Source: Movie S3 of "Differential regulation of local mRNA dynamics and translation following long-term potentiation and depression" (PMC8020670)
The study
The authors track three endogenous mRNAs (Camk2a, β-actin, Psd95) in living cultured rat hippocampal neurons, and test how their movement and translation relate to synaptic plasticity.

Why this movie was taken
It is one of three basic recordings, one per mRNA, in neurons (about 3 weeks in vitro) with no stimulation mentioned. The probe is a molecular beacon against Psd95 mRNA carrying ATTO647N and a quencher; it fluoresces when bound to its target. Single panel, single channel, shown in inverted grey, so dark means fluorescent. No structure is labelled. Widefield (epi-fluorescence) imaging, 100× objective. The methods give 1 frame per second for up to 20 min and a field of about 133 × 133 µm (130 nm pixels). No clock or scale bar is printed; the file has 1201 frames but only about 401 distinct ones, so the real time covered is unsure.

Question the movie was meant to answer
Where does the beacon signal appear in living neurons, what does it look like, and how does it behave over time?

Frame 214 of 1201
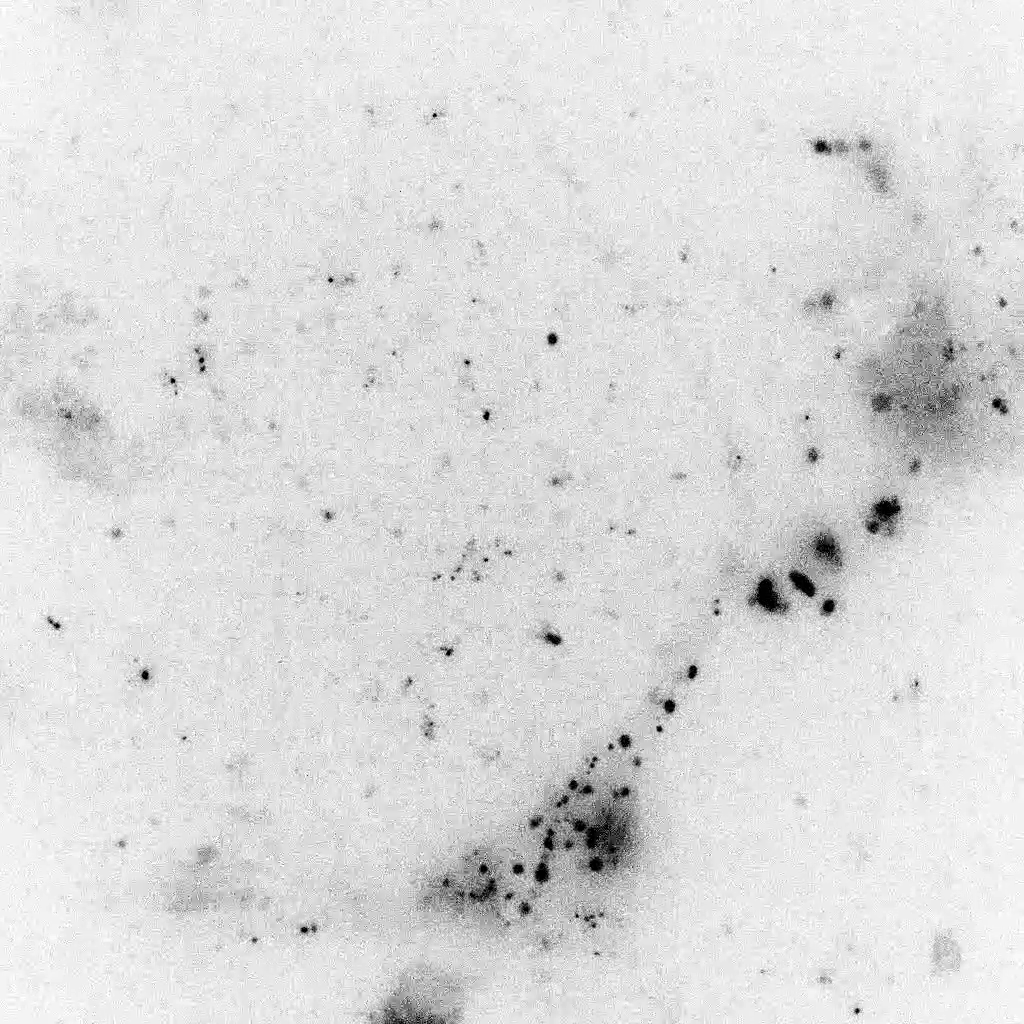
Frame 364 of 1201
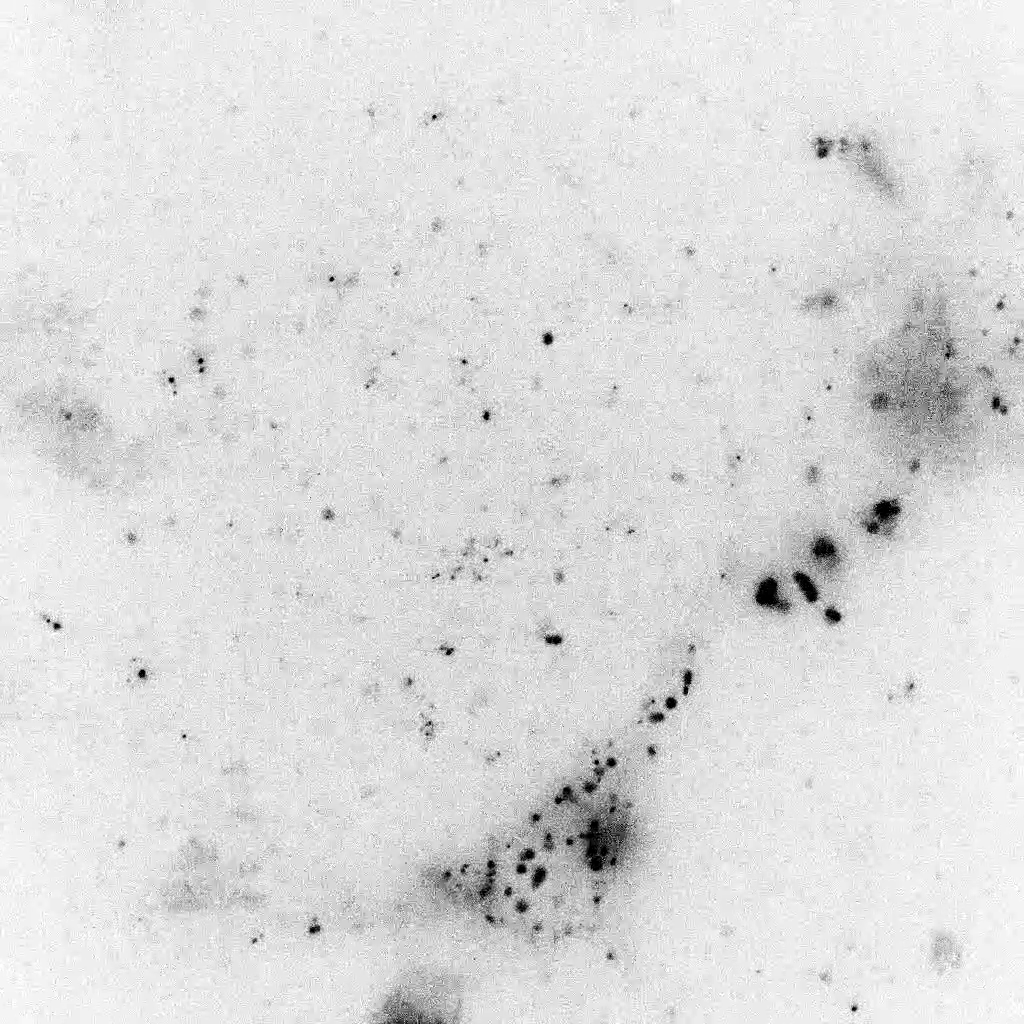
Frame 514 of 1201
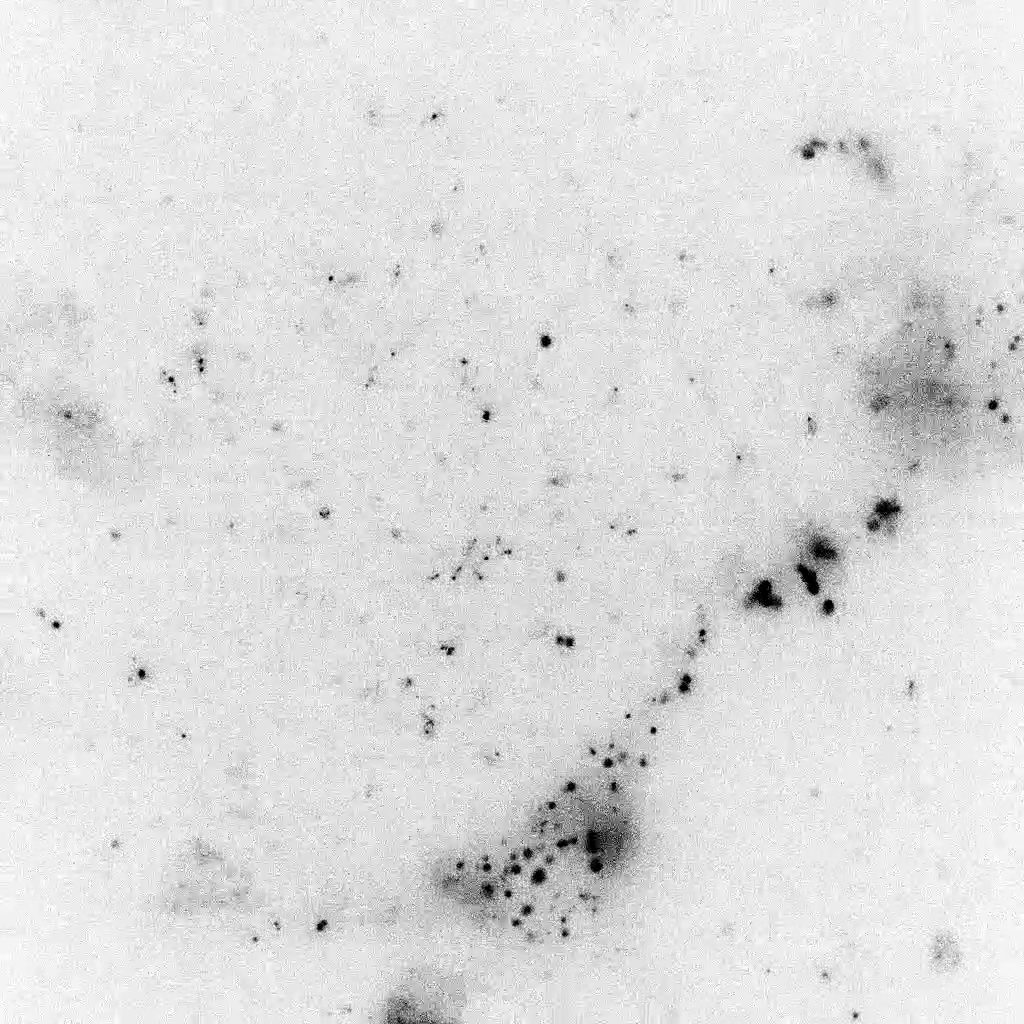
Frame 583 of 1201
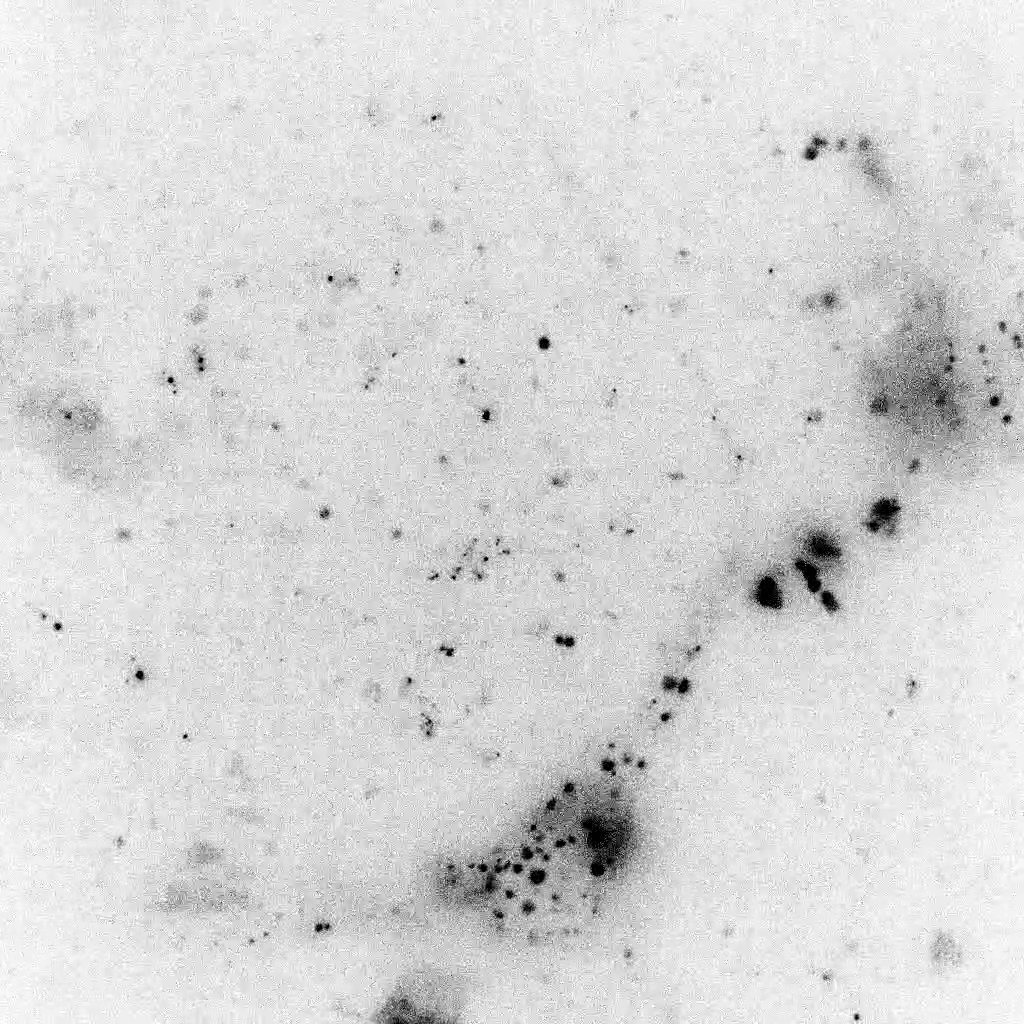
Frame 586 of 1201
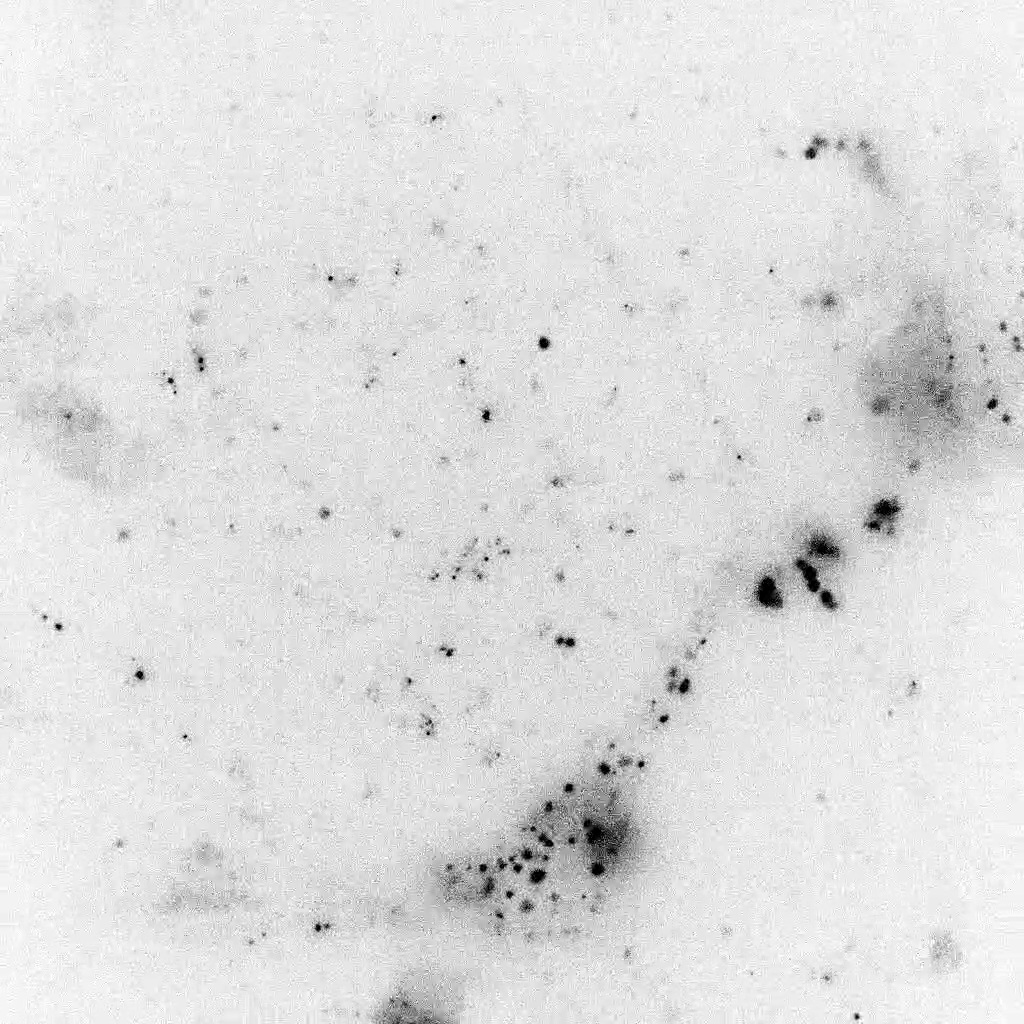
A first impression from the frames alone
Cargo returns to the same two stopping places on the dendrite. Seen: the large punctum waits at one position from about 214 to 412, moves about 3 µm outward by 514, stays until about 618, then the dense body is back within about 1 µm of the old position by 686. It is there again at 886, 926 and 1201, and returns after its excursion near 961. A place about 8 µm further out holds a pair at 309-343, is mostly left later, and is where the 'delivered' particle stops from about 926-961 to 1201. The notes treat these as separate anchoring events, but across the movie the positions recur. Known: cargo can be captured intermittently at dendritic sites. Inference: the stop may be a property of the dendrite (spine base, branch, ER or microtubule feature) rather than of the particle. In a short one-dimensional path, chance recurrence is possible.

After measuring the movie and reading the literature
Cargo revisits one dendrite spot; chance not excluded
One bright spot in one neuron's branch really does leave and come back to nearly the same place twice, but the tests do not show that the branch has fixed stopping places, and spots in the control movie also appear to return.

The tests that the 'fixed stopping place' idea needs mostly came out against it, and the decisive one, a marker for synapses, actin, ER or microtubules, cannot be run on this single-channel movie.

What is seen: in 1 dendrite of 1 neuron, one bright body dwells at s = 84.6 px in frames 199-470, sits 2.8 µm further out in 505-615, is back at 88-91 in 640-925, dips about 2.3 µm inward, returns to 87.5, and ends at 80. There is no stage drift. So 2 of 2 excursions end within about 0.8 µm of the first stop. Only 1 of 2 was followed continuously; in the other the body lies against another bright one. The outer place is looser: the early and late bodies differ by up to 1.5 µm, and a faint spot stays there for a time in between. Several other long dwells exist.

Measurements against fixed sites: the body makes 3 visits, against a median of 2 in shuffled tracks (P = 0.27-0.47). Pauses of different tracks do not coincide more than after shifts in any S3 test (P = 0.10-0.63 at 0.52 µm). The outer zone is not enriched (P = 0.18-0.34), and the best window anywhere is no better than chance (P = 0.54-0.58). One rule applied to every movie finds leave-and-return in 1 of 15 moving tracks here, 6 of 173 β-actin, 6 of 135 Camk2a, and 6 of 35 in the GFP-beacon control. Those were not checked by eye.

Measurements for: window occupancy 0.75 against 0.51-0.58 (P = 0.03-0.08); bright pauses in the inner zone 11 against 6.3 (P = 0.03, zone chosen in advance by the reader from this same movie); a second bright punctum stopping there; one β-actin setting (P = 0.019). None survives correction. The pooled test usually detects sites holding half of the pauses but often misses them at 30%, so one weak site remains possible.

The source paper plots a returning β-actin particle in Fig. 2B but, in what I opened (Figs 1-4, S1, S2), no dwell positions. Place-dependent pausing is known for lysosomes at actin patches (PMC6669925) and docking near synapses for mRNA (PMC6639396); a run-and-rest walk without fixed sites describes mRNPs (PMC10946522).

I conclude that the recurrence is genuine for one body at one place. Ordinary run-pause motion on a short path explains it best. Cause and cargo identity are untested.

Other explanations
1. Fixed capture site at the inner stop, such as an F-actin patch or spine base (about 20%). For: checks as above, and published precedent. Against: stop mean wanders over s = 80-91, scan P = 0.54-0.58, no S3 pooled clustering.

2. Identity swap in the 490-640 episode (about 30%, compatible with the main explanation). For: fused images and similar brightness. Against: the second return was followed. It cannot be settled from these images.

3. Crowding by neighbours sets positions (about 10%). Not tested.

4. Drift or repeated frames (under 2%): against, a check (drift sampled every 20th kept frame).

5. Cargo is beacon in endolysosomes rather than mRNA granules (perhaps 30%; a separate question from return). For: moving and returning spots also appear in the GFP-beacon movie (35 moving of 202 long tracks), though its specificity, crop and tracking were not examined. No organelle marker, so untested.

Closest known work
Nearest: PMC6669925 (opened in passages). Lysosomes and KIF17-driven peroxisomes pause at dendritic F-actin patches, compared with shifted patch positions. Same: stopping set by place. Differs: actin marker, organelle cargo; I did not see return of one particle tested.

PMC6639396 (opened in passages): Rgs4 reporter mRNA granules patrol dendrites and dock near PSD-95 clusters. Same: reversible docking of dendritic mRNA. Differs: 1-min recordings, synapse marker.

PMC10946522 (opened in passages): β-actin and Arc mRNPs follow a Lévy walk with random rests, a model without fixed sites. PMC5783941, same group of models (abstract opening only).

PMC10914971 (abstract opening only): BDNF mRNA confined under spines after cLTP. PMC5563073 (abstract opening only): RNA granules dock at axon branch sites.

Left as new: only that 1 Psd95-beacon body returned twice to one 2.1 µm zone; no new mechanism.

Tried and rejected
Drift and repeated frames as causes. First full-array analysis ran out of memory and was redone on a crop. Block-shuffle null, pooled clustering at several settings, planted-site power control, each named zone separately, scan-corrected window, and leave-and-return counts in S1, S2, S3, S4. No correction for multiple tests was applied; the P = 0.019-0.03 values would not survive one. The automatic rule found only 1 of 15 S3 tracks because tracks fragment; it underestimates returns, and the hand-linked path of a check is longer than any automatic track. Track pieces of one body can count as different tracks despite the 15-frame gap rule in the pair test, which inflates agreement; the zone counts of a check have no gap rule. Real time per frame in S3 is unsure, so no dwell is given in seconds. Not possible here: synapse, actin, microtubule or ER markers.

